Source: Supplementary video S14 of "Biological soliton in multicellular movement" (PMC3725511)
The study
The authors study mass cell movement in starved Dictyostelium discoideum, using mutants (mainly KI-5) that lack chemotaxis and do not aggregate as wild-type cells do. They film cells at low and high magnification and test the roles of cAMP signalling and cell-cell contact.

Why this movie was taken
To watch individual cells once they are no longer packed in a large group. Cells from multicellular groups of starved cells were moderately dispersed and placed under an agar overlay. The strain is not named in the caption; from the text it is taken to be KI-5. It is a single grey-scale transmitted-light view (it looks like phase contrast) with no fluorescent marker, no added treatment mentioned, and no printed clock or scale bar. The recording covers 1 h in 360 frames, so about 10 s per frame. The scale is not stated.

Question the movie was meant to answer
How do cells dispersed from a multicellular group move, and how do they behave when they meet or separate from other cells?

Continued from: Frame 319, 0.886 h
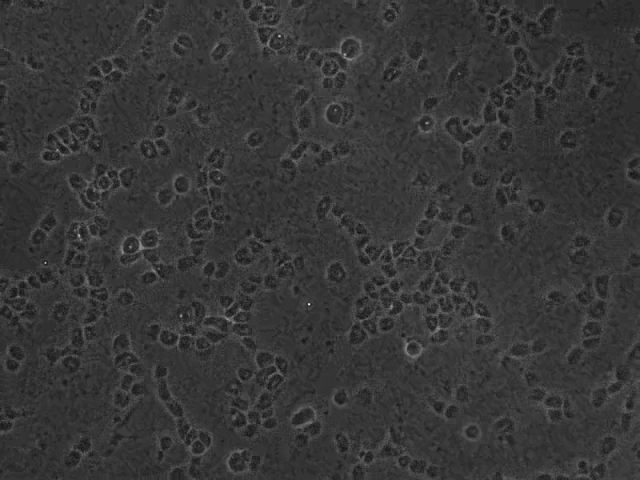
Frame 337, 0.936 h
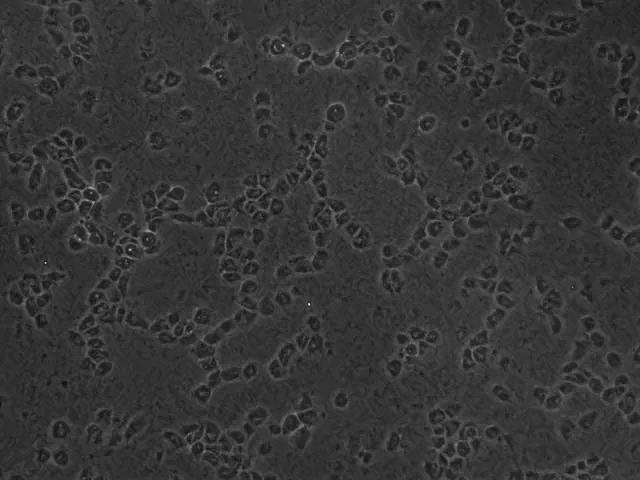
The crawling cells convert compact groups into an open network, again using fixed cells as junctions. Beside the abandoned bright-rimmed pair, separate clusters join within a minute, linking the pair to the neighbouring column and almost closing a loop. Its far side then opens by about 2 min. Other files link up below, and by 3 min they nearly surround a larger cell-free area. The pair stays put, and one member's rim stands out again as cells on its side leave.

The central sheet feeds a file upward to the loner with the close companion, while its lower end opens into two arms that almost ring the lower loner by 1.5 min. The arms part, probably through opposed traction, leaving a small cluster around that loner with its rim dimmed. The upward file separates from the sheet's remnants by 3 min but connects with a row from the pair's neighbourhood. A parent sheet can therefore disperse while its file keeps new partners.

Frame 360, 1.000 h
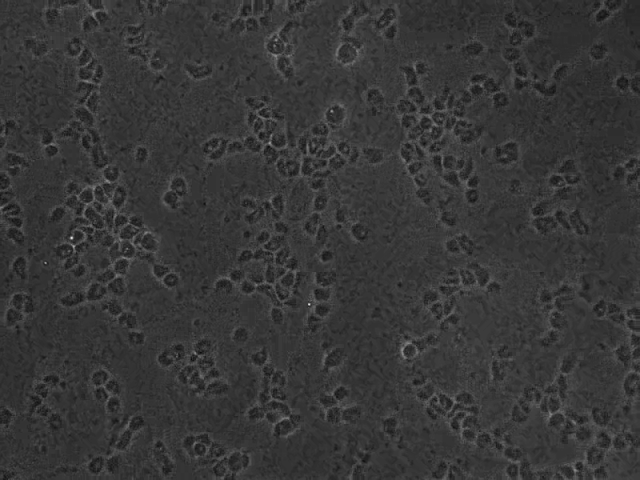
The cells end the hour still exchanging neighbours, having just turned part of their open network back into packed groups. Beside the abandoned bright-rimmed pair, the loop opens within about a minute and nearby cells pack into a polygonal sheet by 2 min; a long file from above joins it by the end. Central cells form an arch around open ground, whose outer limb then draws in as they regroup near the fixed loner with the close companion.

On the side, one group splits by about 1.3 min, probably through opposed crawling. Part moves off and later divides, while other cells appear to join a new sheet above, assembled from a ring around a previously isolated, fixed cell.

The lower loner is bared again by 2 min and stays put. It remains bright when a file reaches it, which weakens any simple link between contact and flattening. Overall, reversible adhesion plus following probably sustains collective travel without a lasting group, though this movie tests neither chemotaxis nor adhesion molecules.

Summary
Starved Dictyostelium amoebae, probably KI-5, crawl on actin-driven fronts and hold neighbours through reversible adhesion, so collective travel persists while group membership keeps changing. At 0 h dispersal had left a near-closed sheet, chains and loners. By 0.03 h two chains were advancing as files, their rear cells retracing the path ahead. From 0.13 to 0.32 h, bridges formed and broke within minutes. The first sheet tore apart around 0.22 h, when a file of about seven cells left and kept travelling, and another sheet assembled near 0.31 h and unravelled by 0.37 h. Opposed traction probably caused these breaks, though force was not measured. Gaps could also close, as at 0.53 h, and contacts could re-route an arm, as at 0.58 h. Rounded cells bared as groups left at 0.43 h had been immobile beforehand, whereas other detached cells crawled on alone (0.43 to 0.49 h). Sheets, files and clusters were still interconverting at 1 h, with no lasting aggregate.

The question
The movie answers this partly. Cells that meet often join and travel in one-cell-wide files, and rear cells follow those ahead most clearly at 0.03, 0.27 and 0.63 h. Cells that separate regroup, continue as independent files (0.22, 0.37 h) or crawl alone. Contact is not sufficient for travel, since several touched loners never moved, and not required, since at least eight cells crawled alone at various times. Lone cells that could be tracked fell into two kinds, nearly static or moving about as fast as cells in contact (median near 0.8 cell length per minute), though tracking was sparse for loners and approximate in crowds. What contact adds is therefore probably a shared heading. In later work on KI cells, speed was only slightly higher inside moving bands than outside, while direction was much more persistent, and loss of TgrB1 weakened following (PMC7213982). Front-rear polarity is mostly unresolved here. Without a wild-type or adhesion-mutant comparison, the movie cannot exclude residual chemical signals or show which molecules mediate following.

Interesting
First, some rounded cells stay fixed while files link through them; the two best followed shifted by no more than about one cell diameter in 50 to 60 minutes. They may be passive adhesive waypoints, lacking polarity or viability. I am confident of the immobility but not its cause; a viability dye and a live F-actin reporter would help.

Second, bright rims often fade when neighbours crowd around a rounded cell and return when they leave (0.73 to 0.89 h). Contact alone does not explain this: one loner kept its bright rim while joined by files at 0.27 to 0.32 h and at 1 h. Flattening or masking of the phase halo by overlapping neighbours are both possible, and confidence is low. Confocal height measurements or interference reflection imaging could decide.

Third, groups repeatedly pass through rings around open ground, which form by gap opening or by files meeting, then break or fill. Head-to-tail following may close loops, and weak adhesion may reopen them. I am confident of the rings but unsure about circulation. Sparse nuclear labelling with tracking would test it, and adhesion mutants such as tgrB1-null cells could show whether rings need that contact system.

